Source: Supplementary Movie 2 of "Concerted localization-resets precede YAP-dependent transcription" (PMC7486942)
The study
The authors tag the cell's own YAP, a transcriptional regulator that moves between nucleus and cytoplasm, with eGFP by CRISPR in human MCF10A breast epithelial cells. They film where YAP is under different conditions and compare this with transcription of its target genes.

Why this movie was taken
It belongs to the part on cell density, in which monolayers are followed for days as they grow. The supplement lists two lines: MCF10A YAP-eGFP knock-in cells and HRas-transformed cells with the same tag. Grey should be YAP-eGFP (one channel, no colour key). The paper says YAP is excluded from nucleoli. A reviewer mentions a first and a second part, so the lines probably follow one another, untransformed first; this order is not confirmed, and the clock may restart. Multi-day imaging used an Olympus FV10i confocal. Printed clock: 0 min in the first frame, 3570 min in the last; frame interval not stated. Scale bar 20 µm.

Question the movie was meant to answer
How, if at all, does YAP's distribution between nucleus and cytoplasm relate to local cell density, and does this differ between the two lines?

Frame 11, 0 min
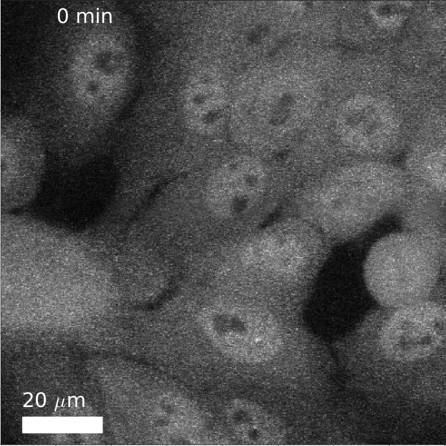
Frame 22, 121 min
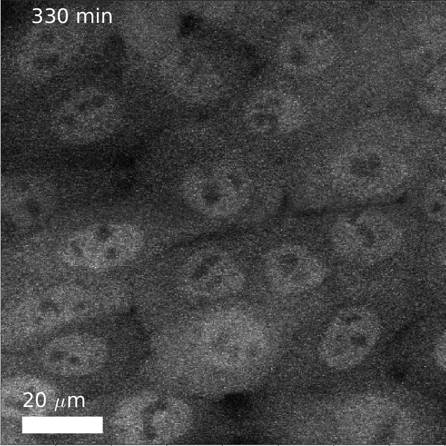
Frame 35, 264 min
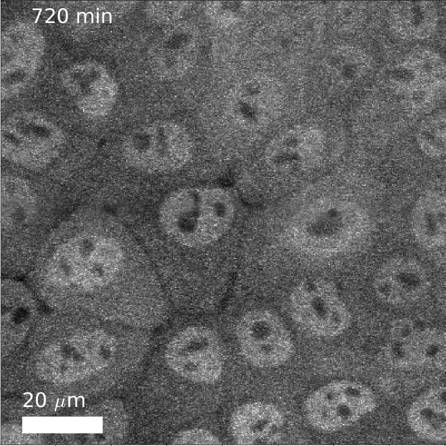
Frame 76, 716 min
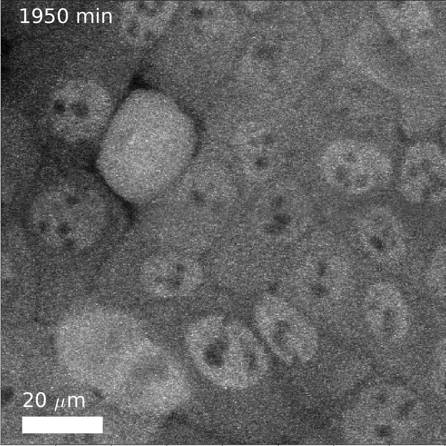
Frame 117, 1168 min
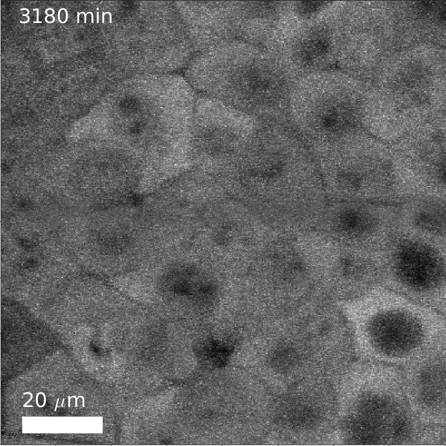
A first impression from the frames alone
Nuclear YAP falls before the number of nuclei in view rises much. Seen: by the earlier measurements the typical nuclear-to-cytoplasmic ratio halves (about 1.7 to 0.8) while the number of nuclei in view changes little; strong packing comes later. Known: LATS responds to serum, nutrients, junction maturation and tension as well as cell number. Inference: a time-dependent process, such as junction maturation, apical-basal height increase or medium exhaustion, may start the shift, with crowding deepening it later. A density-only account would not predict this order.

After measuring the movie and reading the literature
YAP leaves nuclei before local crowding increases
In one small field of growing breast epithelial cells, 14 of 15 followed nuclei lost YAP within eight hours while the spacing to their neighbours did not change, just after the cells had slowed down; the cause was not tested, and the paper's larger data set shows average density rising over the same hours.

The cause of this YAP loss cannot be tested here: it needs wells at several densities, fresh medium and wide fields. What can be tested is the order of events in one 110 um field.

The order holds. Median nuclear-to-cytoplasmic YAP goes from 1.41 at 12 h to 0.91 at 44.5 h, while the count is 31 and then 22-27; the count rises to 32, 36 and 43 only at 55-80 h. Motion-averaged frames argue against overlooked nuclei. Of 15 followed nuclei, 14 fell by more than 0.1 between 36.5 and 44.5 h and all had fallen by 49.5 h. Their mean distance to the four nearest nuclei stayed at 22 um, and none of 7 interior cells lost more than 10% of its nucleus-based area. At matched density the ratio still falls, from 1.43 to 0.91 to 0.71 at 12, 44.5 and 55 h.

Nuclei moved at 2.9 um/h at 12 h, 1.65 at 32.5 h, 1.0 at 36.5 h and 0.6 at 40.5 h. Slowing therefore comes just before the steep fall. This suggests, without showing, that a monolayer settling into confluence begins to exclude YAP.

Several measurements oppose a simple version. Gaps were almost absent at 10-15 h while YAP was fully nuclear, so gap closure is not enough. A smaller YAP drop had already happened by 19.5 h. Denser places within a frame tend to have lower ratios, the right side goes first, and density adds to the regression. By 49.5 h cells whose neighbours came closer had lost more YAP (rho 0.59, P = 0.02), although not by 44.5 h. Density thus seems to deepen the loss.

The paper's pooled curves, 915 tracks with a 69 um radius, show density and YAP turning together at about 25 h, and the authors describe a threshold and concomitant packing. The reader's refutation condition is met for the average. Crowding outside this crop cannot be excluded. Medium use alone fits poorly, since ratios range from 0.61 to 1.48 in the same dish at 44.5 h.

Neither other movie repeats the full fall. Movie 3 shows at most a beginning and features reversible fluctuation; Movie 4 stays nuclear with gaps present.

The nearest opened papers are the source and PMC10340159, where contact and density restrain YAP in confluent MCF10A. What remains is a single-field ordering in live cells: real, modest and not general.

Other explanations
1. Crowding outside the crop acting on these cells (shared tension, front from the right). For: spatial gradient; Fig. 2c (915 tracks, 69 um radius) has density rising from about 15 to 28 neighbours from 25 to 45 h as N/C falls from about 1.37 to 1.0 (by eye). Against: no local compression. About 30%; not excludable.
2. Delayed or threshold response to density already reached at 12 h (about 2560/mm2). For: the paper's threshold. Against: the count fell back to about 1820-2070/mm2 before the main fall. About 10%.
3. Medium use, elapsed time or light exposure. For: time beats density in the regression; starved cells lack nuclear YAP. Against: cells in the same medium range from 0.61 to 1.48 at 44.5 h. I found no statement on medium renewal during imaging. About 12%.
4. Taller cells or a changed plane lowering N/C optically. Could help 1.4 reach 1.0; does not make nuclei of 0.6 beside 1.5 with sharp nucleoli. About 8%.
5. Missed nuclei: tested, not supported.

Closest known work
Nearest, opened: PMC7486942 (source). Same cells and movie; concomitant density rise and YAP loss in pooled tracks. Left as new: in one field, single cells losing nuclear YAP at unchanged neighbour spacing, just after slowing.
PMC10340159 (passages opened): MCF10A; contact and density sustain DAB2IP, which restrains nuclear YAP in confluent cells; no live order of events in the parts read.
PMC9138672 (passages opened): MDCK; junction and actin-belt integrity keep YAP out at confluence; no time course against density in the parts read.
PMC6063886 (opened by keyword, only a Methods passage returned; abstract read): contact inhibition lowers YAP/TAZ activity.
PMC5390311 and PMC7404176 (abstracts only): actomyosin-dependent YAP exclusion in confluent keratinocytes; junction maturation and jamming, no YAP in the abstract.

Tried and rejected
Gap closure as sole trigger: rejected, gaps were nearly absent at 10-15 h with YAP nuclear. My earlier hull-area argument was inflated by a few outer cells: without P and R the hull rises only from 4362 to 4465 to 4547 um2, so the claim is now 'unchanged', not 'expanding'. Missed nuclei and focus loss: not supported. Movie 3 as a crop of Movie 2: no match found (r 0.16-0.22; no rotation, no positive control). First motility script returned nothing, rerun as checks. The optical-flow shift control reused frame noise, so nuclei were tracked independently. Void fraction after about 50 h is contaminated by dark nuclei and unused. HRas speed (4.5-6.6 um/h to about 46 h) was not checked by nucleus tracking and is not used as evidence.

